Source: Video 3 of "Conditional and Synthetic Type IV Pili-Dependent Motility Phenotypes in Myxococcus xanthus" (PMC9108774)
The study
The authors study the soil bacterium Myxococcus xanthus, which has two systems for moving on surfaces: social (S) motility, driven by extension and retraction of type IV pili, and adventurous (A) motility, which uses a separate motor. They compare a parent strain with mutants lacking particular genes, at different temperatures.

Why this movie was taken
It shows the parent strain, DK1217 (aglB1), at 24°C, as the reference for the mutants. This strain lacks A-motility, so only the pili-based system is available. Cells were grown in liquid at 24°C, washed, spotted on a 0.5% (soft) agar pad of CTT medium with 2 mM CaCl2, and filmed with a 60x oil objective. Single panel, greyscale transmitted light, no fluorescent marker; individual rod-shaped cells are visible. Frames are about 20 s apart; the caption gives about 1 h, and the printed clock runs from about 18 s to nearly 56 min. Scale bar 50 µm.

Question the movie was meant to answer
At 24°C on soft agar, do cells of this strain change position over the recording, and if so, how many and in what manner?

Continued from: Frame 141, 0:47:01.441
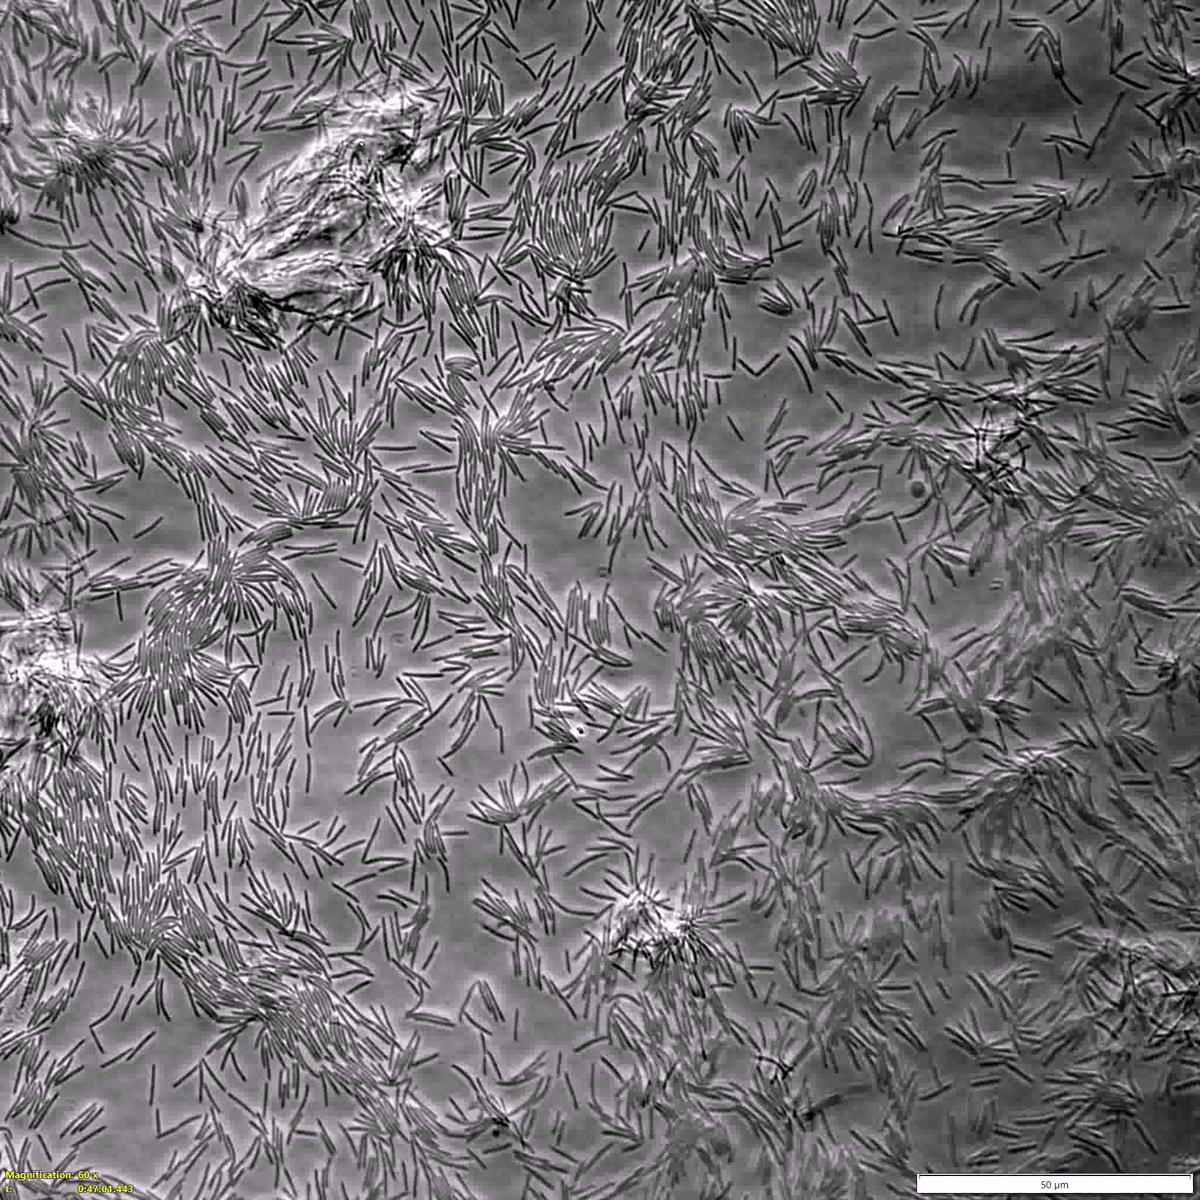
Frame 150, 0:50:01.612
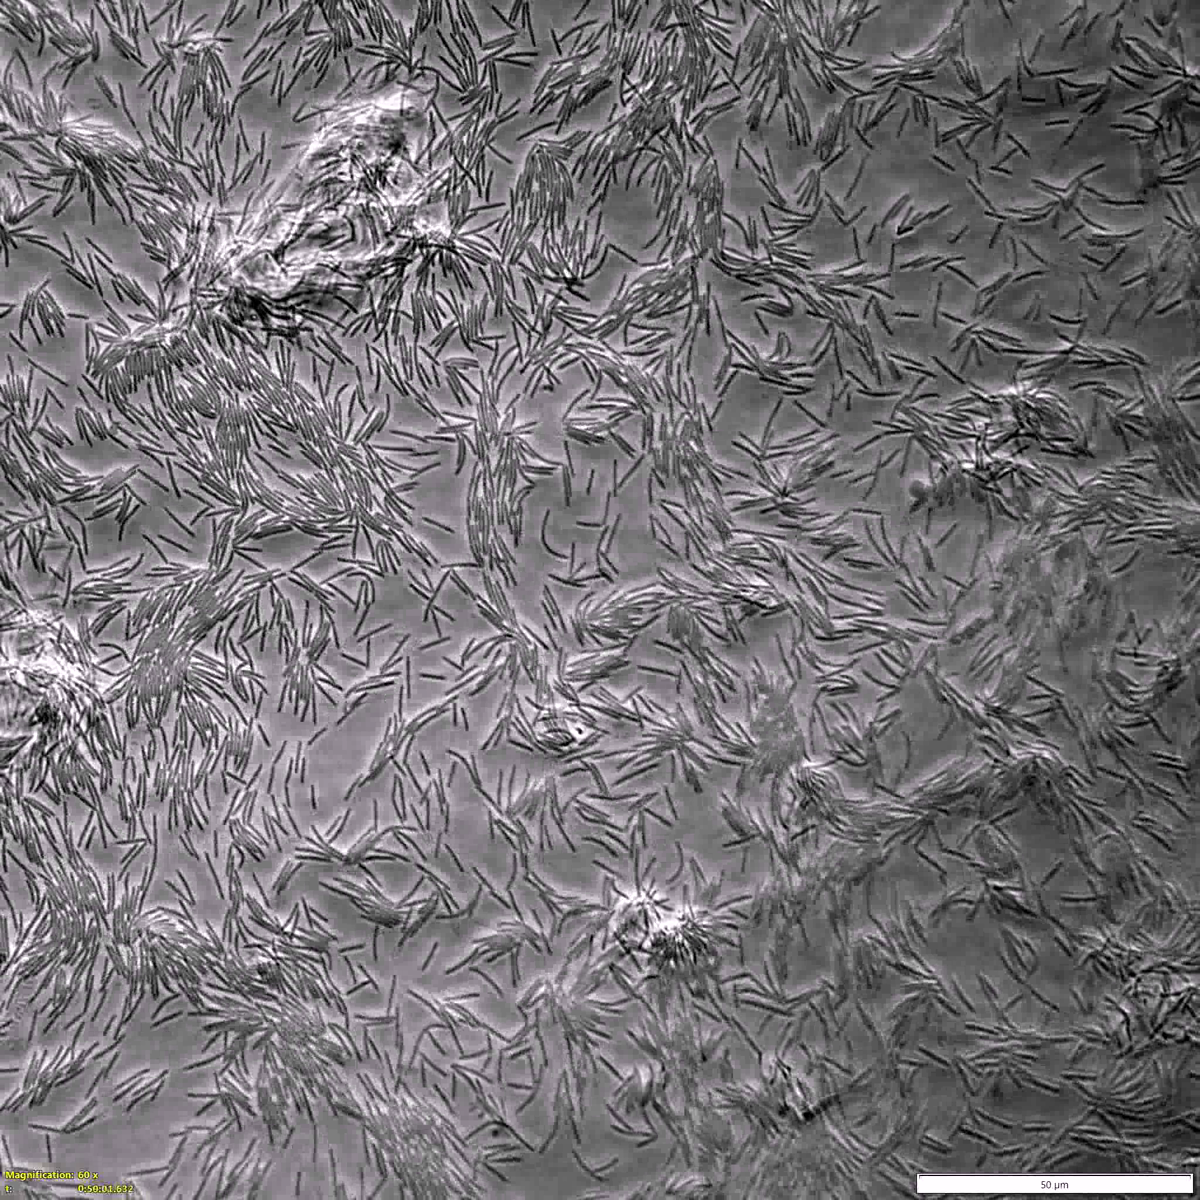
The pili-driven cells now open several hubs and fans into longer streams, while the winding column below the upper clump holds together. That column is still about 50 µm long after three minutes; its upper star loosens and its path straightens. Probably tension from both ends straightens it, and cells joining as others leave could keep it going.

To its right, the dense wedge first rounds up, then narrows. Over the last minute or so an arch and a second descending column form beside it, probably fed partly by its cells. To the left, a fan spreads upward, then merges with neighbouring rafts into a broad diagonal sheet. The star above the left-edge clump likewise loses its radial form, although its bridge to the clump remains.

Near the upper clump's right side, the stream above a small hub separates into a compact dome, yet the hub's overlapping cells hold their place. Anchoring at one end thus does not prevent a link from dividing.

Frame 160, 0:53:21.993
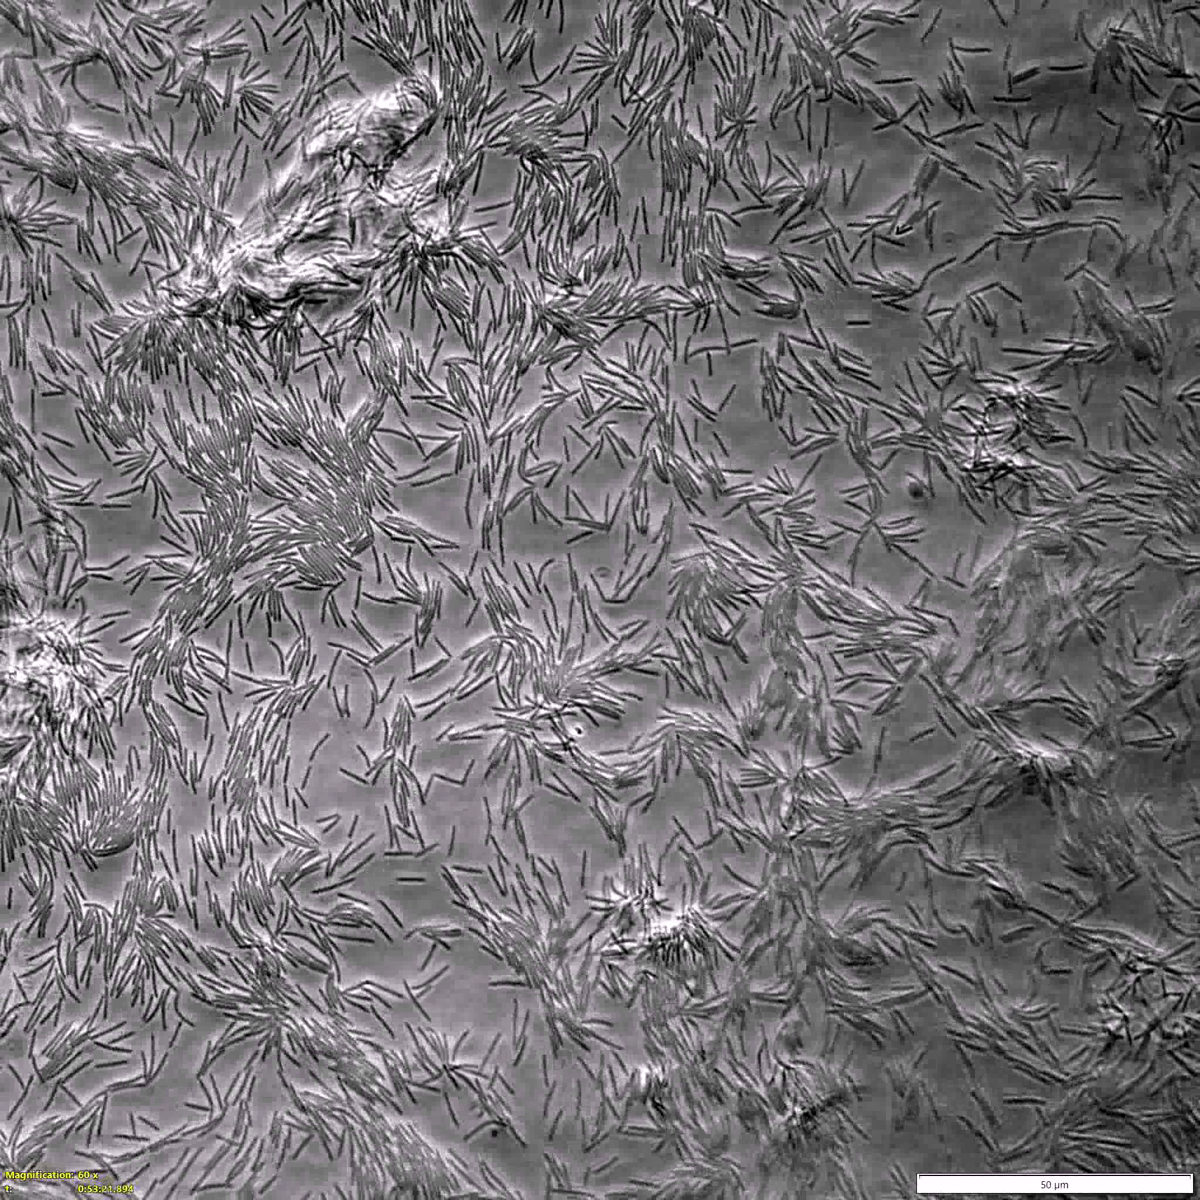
The pili-driven cells now dismantle the winding column that had lasted over three minutes. It thins and splays within about two minutes, leaving loose cells above and a gap lower down, while the small hub at its former lower end becomes a broad radial star. Some of the column's cells may have been drawn into the star, though I can't follow them individually. Neither straight alignment nor tension, if present, kept the link intact.

Beside it, the diagonal sheet begins to gather along its lower side within about 80 seconds, forming a dense, rounded front. Its upper side loosens, leaving a sparse zone below the large upper clump's fringe, while its lower end stays joined to the stream reaching the left-edge clump. Probably retraction among neighbours packs the sheet as contacts toward the upper clump give way, though coordinated reversals could contribute. Beneath the left-edge clump, formerly loose cells draw into a compact dome. The thick clumps still hold, and regrouping remains brisk after 53 minutes.

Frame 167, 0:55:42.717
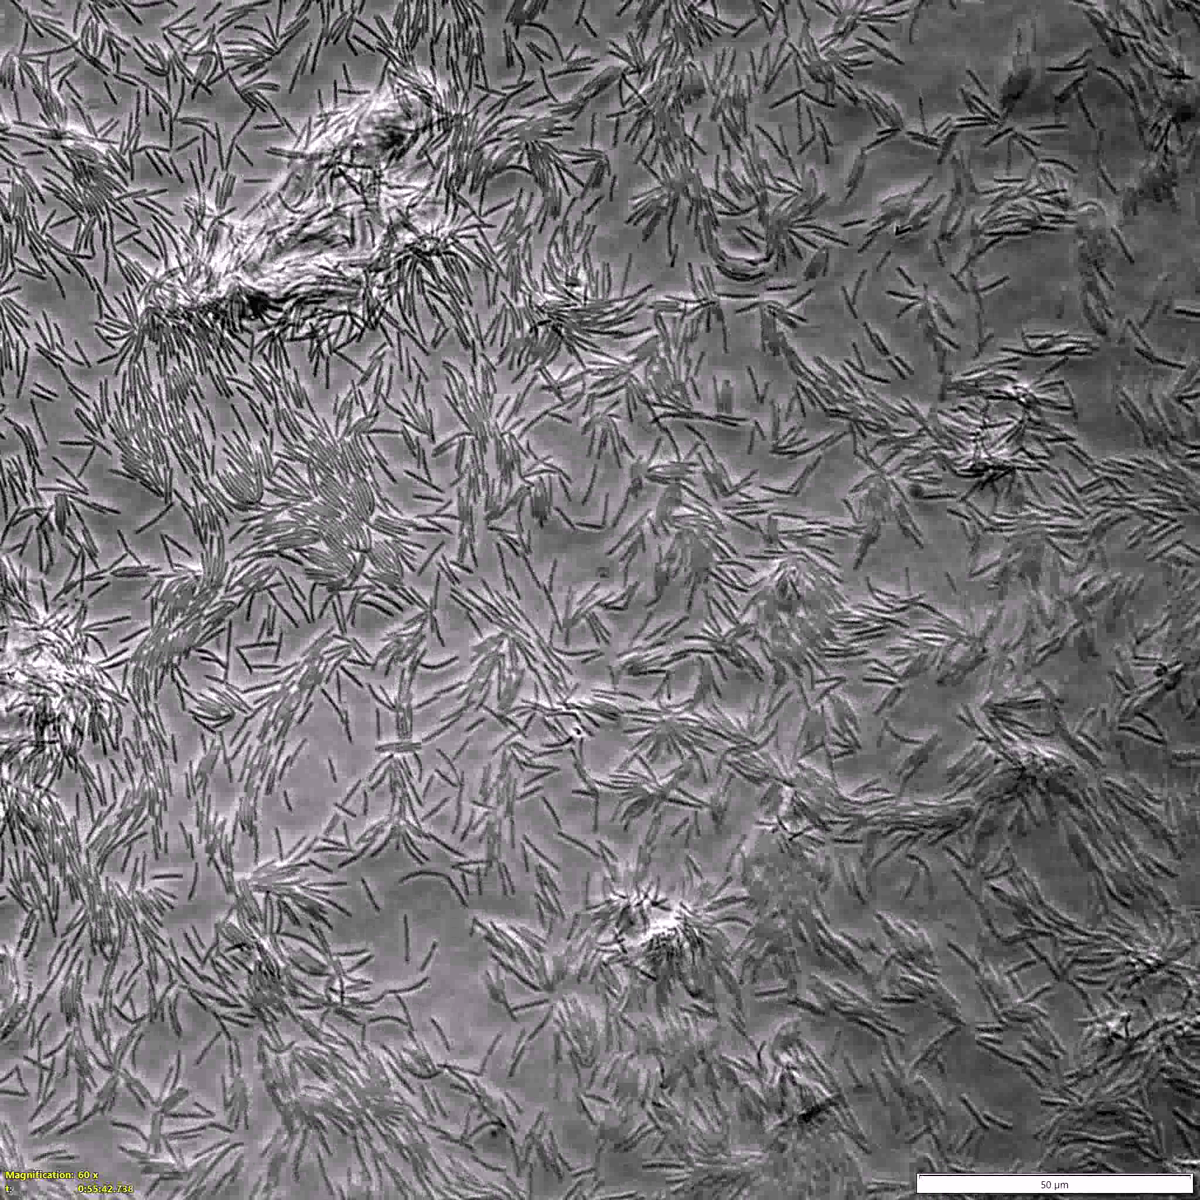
The pili-driven cells are still rebuilding their links as the recording ends. The diagonal sheet's rounded front loses its sharp edge within about a minute and a half and spreads into a splayed hub, while a small domed fan separates beside it. Its stream to the left-edge clump persists, and aligned cells again reach down from the upper clump's fringe. Probably renewed pulls on several sides divide the sheet, though reversals could do the same.

The recently formed radial star opens into an inverted V with streams on its flanks, so it lasted only a few minutes. Nearby, a loose band lengthens into a curved column nearly 40 µm long, and the dome beneath the left-edge clump unfolds into streams.

Over 55 minutes at 24°C, most cells in view change position, mainly as rafts and streams that repeatedly join and part around slower clumps. This fits active S-motility without obvious slowing, but the movie shows neither pili nor whether truly isolated cells travel.

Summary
With A-motility disabled, DK1217 cells probably move by type IV pili that grip exopolysaccharide on neighbours or agar and retract. Tension would then pull cells into rafts and stretch streams until weak contacts fail. Within 3 min, rafts shift 15–20 µm and star-shaped groups appear; by 6 min, rafts merge into compact fans. From about 10 min, cells converge by one pole on star-shaped hubs that hold their place for minutes. At 13–14 min, a fan travels about 8 µm in a minute and fuses with another into a star. Bridges form and break throughout: at 20–21 min one hub unrolls into a sheet, which collapses into a new hub by 24 min; a 90 µm column stands at 37 min and breaks up by about 44, and a split beside the left-edge clump has closed again by 47. Hubs are dismantled too, at 20–21, 31–34 and 53–56 min. Thick clumps hold their positions, while cells come to cover about a quarter more of the ground between them. Regrouping continues to the last frame.

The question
Yes: most cells in view change position at 24°C. They travel mainly as rafts, fans and streams that move in different directions, merge, stretch, split and turn back, while thick clumps stay in place. Over any 3 min, only about 7–18% of the cell pattern overlaps its earlier self beyond chance, and much of that lies in clumps and hub cores. This turnover is no slower at the end than in the middle, and fixed clumps and different directions argue against drift. The movie answers clearly that cells move and how groups behave. It gives how many only as this turnover of the pattern, not as a count of tracked cells. It does not show pili. Nor can it settle whether truly isolated cells travel, because in the early frames sampled no separable rod lies much more than a cell length from its neighbours; one sparsely surrounded cell stayed put for several minutes while others came and went.

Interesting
1. The single layer fills faster than growth alone would readily explain. Ground coverage rises by about 25% in 55 min, whereas even a 4 h doubling time, as used for another strain [PMC4928896], would add about 17%, and growth at 24°C is probably slower. Clumps could feed the layer, but the right-hand clump fades clearly late on, the left-edge one only slightly, and the large upper one not at all. Low confidence in clumps as the source, since arrivals from outside the view, growth and focus could contribute. Test: mix in a few fluorescent cells and take z-stacks.

2. Cells repeatedly converge by one pole into stars. Hubs could be shared pilus or exopolysaccharide anchors; in other work, small groups on plastic arrange radially around an exopolysaccharide core [PMC3158785]. The pattern is clear, the cause here uncertain. Test: label pili, PilT or polarity proteins and exopolysaccharide, and compare mutants lacking PilA, PilT or exopolysaccharide.

3. Streams draw back after parting. Tension release, coordinated retraction or capillary pull could explain this, and reversals could also return them. Frames 20 s apart are too sparse to tell a sudden recoil from steady travel. Low confidence in any one cause. Test: film at one frame per second, cut bridges with a laser, vary surface moisture and use Frz reversal mutants.

